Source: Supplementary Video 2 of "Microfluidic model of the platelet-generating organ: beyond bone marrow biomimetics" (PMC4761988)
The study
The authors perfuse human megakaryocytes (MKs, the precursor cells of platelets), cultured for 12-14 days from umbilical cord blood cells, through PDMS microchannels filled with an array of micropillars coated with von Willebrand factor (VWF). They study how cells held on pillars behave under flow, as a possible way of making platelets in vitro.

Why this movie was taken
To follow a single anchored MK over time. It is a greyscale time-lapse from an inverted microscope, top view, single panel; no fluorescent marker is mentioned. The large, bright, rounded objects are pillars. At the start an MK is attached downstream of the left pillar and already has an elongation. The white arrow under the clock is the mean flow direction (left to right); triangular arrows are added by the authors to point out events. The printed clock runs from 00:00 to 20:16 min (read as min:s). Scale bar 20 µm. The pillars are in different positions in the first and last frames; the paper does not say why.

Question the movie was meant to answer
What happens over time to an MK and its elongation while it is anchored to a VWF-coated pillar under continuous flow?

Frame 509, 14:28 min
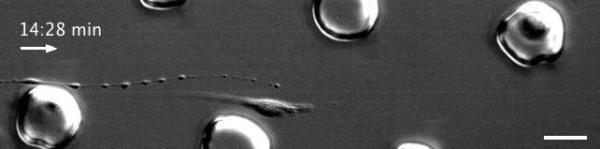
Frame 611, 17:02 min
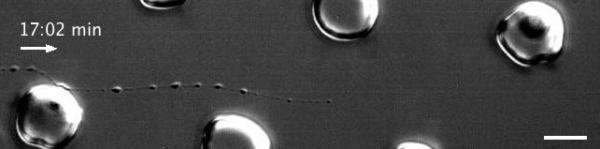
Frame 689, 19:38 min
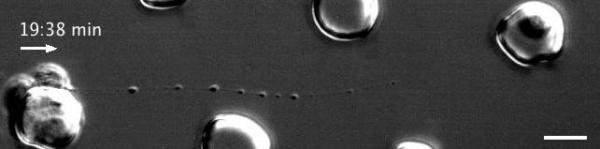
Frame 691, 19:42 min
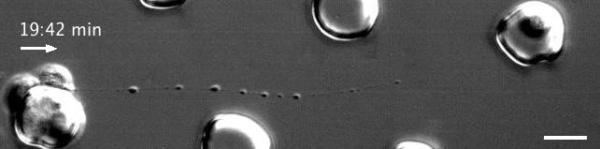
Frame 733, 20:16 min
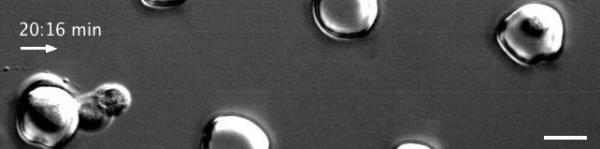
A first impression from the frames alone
The upstream thread bows outward while the part beyond the pillar keeps stretching, as if load has moved to a second hold. Frames: from about 12:12 to 14:56 the thread reaches the middle pillar almost straight. From 15:40 its upstream beads stand progressively farther to the side of the pillar, by roughly 6-7 µm by 17:00 as estimated from the sheets. The thread then drops steeply to a swelling that stays on the shoulder. The notes have beads arriving at 0.08-0.12 µm/s but leaving more slowly. Inference: thread is accumulating as slack, so the shoulder rather than the left anchor carries much of the distal drag. Continued arrival despite slack would mean that supply from the cone does not need the full distal pull, leaving room for local drag on the upstream segment or microtubule sliding. It would also explain why the upstream part did not recoil at 20:08. An arch over this pillar was also present before 04:10, when the thread was short and lightly loaded, which fits arching at low tension.

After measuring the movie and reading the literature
Cell thread catches a second pillar, then slackens
In two filmed platelet-forming cells, the long thread pulled out by the flow snagged on the next pillar, and the stretch between the two pillars then bowed out sideways as if it had gone slack.

A megakaryocyte held on a pillar spins out a beaded thread in the flow, and here the thread also runs past a second pillar. Three decisive tests cannot be run on these movies. The left anchor is out of frame, so contour length cannot be traced; neither force nor flow was measured; and no experiment blocks the bond to the pillar.

The bow is real. Upstream beads run within 0.7 µm of a line until 14:56, then move outward to 6.0 µm at 17:00 and 7.3 µm at 18:26, with pillars fixed and focus steady.

It starts after a swelling on the thread stops on the shoulder at about 15:10. Before this, beads beyond the pillar are faster than the bead before it (0.20-0.25 against 0.13 µm/s). At 17:02-17:46 beads arrive at 0.07-0.15 and the nearest ones leave at about 0.04. At 17:46-18:14 those two stand still while others arrive. The segment before the hold shortens from 21 to 6-9 µm, and the one beyond lengthens. A second hold would do this; the low tension is inferred.

Some measurements go against a simple picture. Farther downstream, beads still outran some arriving ones. The reversal ended by 18:58, and the zero-speed point reached the shoulder only briefly, so the hold may creep or pay out. Lost correlation across the shoulder is weak evidence, because upstream beads hardly correlate with each other. A passing cell left seconds before the catch.

Video 3 gives the direct evidence. Its thread catches on a second pillar, bows by about 12 µm and folds into a hairpin. When the first anchor releases, the loop flips downstream, still held at the second pillar. So the hold is seen in 2 of 2 bowing threads filmed closely, and proven by release in one.

The source paper already marks 'anchoring to a 2nd pillar' and 'dissociation from 1st pillar' for the Video 3 cell in Fig. 3b. It does not describe the bow, or the event in Video 2. This is a further case of a labelled event.

On supply, the reader's claim must be narrowed. Feed continued through the stall, in one thread and one 28 s window. But near the field edge it fell from 0.165 just before the catch to 0.07-0.08 µm/s after, so distal pull probably matters. Two upstream beads separated from 3.8 to 13.5 µm, which suggests local drag; microtubule sliding is neither shown nor excluded. The early arch and the missing recoil do not help: the arch flattened after a rupture, and cells hide the shoulder at the end. A VWF bond and a jammed bead would look the same.

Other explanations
1. Flow change alone (a passing cell leaves at about 15:00) shifts the thread: 0.1. It could trigger the catch and explain part of the speed drop, but not the stopped swelling with arriving beads, nor the release in Video 3.
2. Jam, tangle or contact with resident cells instead of VWF-GPIb bonding: about 0.35 as the nature of the hold; not separable here. Resident cells sit at the hold in Video 3.
3. Drift or focus: under 0.03. Out-of-plane tilt may explain some of the apparent shortening.
4. Microtubule sliding as main driver of continued feed: 0.15; neither shown nor excluded.
5. Feed paced wholly by distal pull, with a lag: 0.25. The fall in feed after the catch fits it; continued feed in the stall and the growing bow argue against it.

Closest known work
PMC4761988 (opened, source; nearest): same device, already labels anchoring to a second pillar and release of the first in one cell. Left as new: a second, unlabelled case (Video 2), the bow, and bead speeds either side of the hold.
PMC3667798 (opened by keyword): free proplatelets translocate on VWF under flow and one folds and unfolds; no thread held at two points.
PMC10329040 (opened by keyword): platelet generation in lung and microchannels; passages read have no two-point thread.
PMC6194603 (abstract only, not opened): microtubule sliding in proplatelets. PMC6473708 (abstract only, not opened): tethered polymers in channels, an analogue.
Seven searches gave nothing closer.

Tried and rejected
Zero-speed intercept as proof of a fixed hold: not clean. Automatic swelling centroid: unreliable against the saturated rim. Lost correlation as proof of decoupling: upstream beads barely correlate with each other. No recoil after 20:08: arriving cells cover the shoulder from about 19:26, so it cannot be judged. Early arch as a low-tension control: it flattens just after a rupture. 'Supply does not need distal pull' in its full form: narrowed, since the feed fell after the catch. The contour of the Video 3 bow was not traced; only its height was measured. One script failed and was rerun.

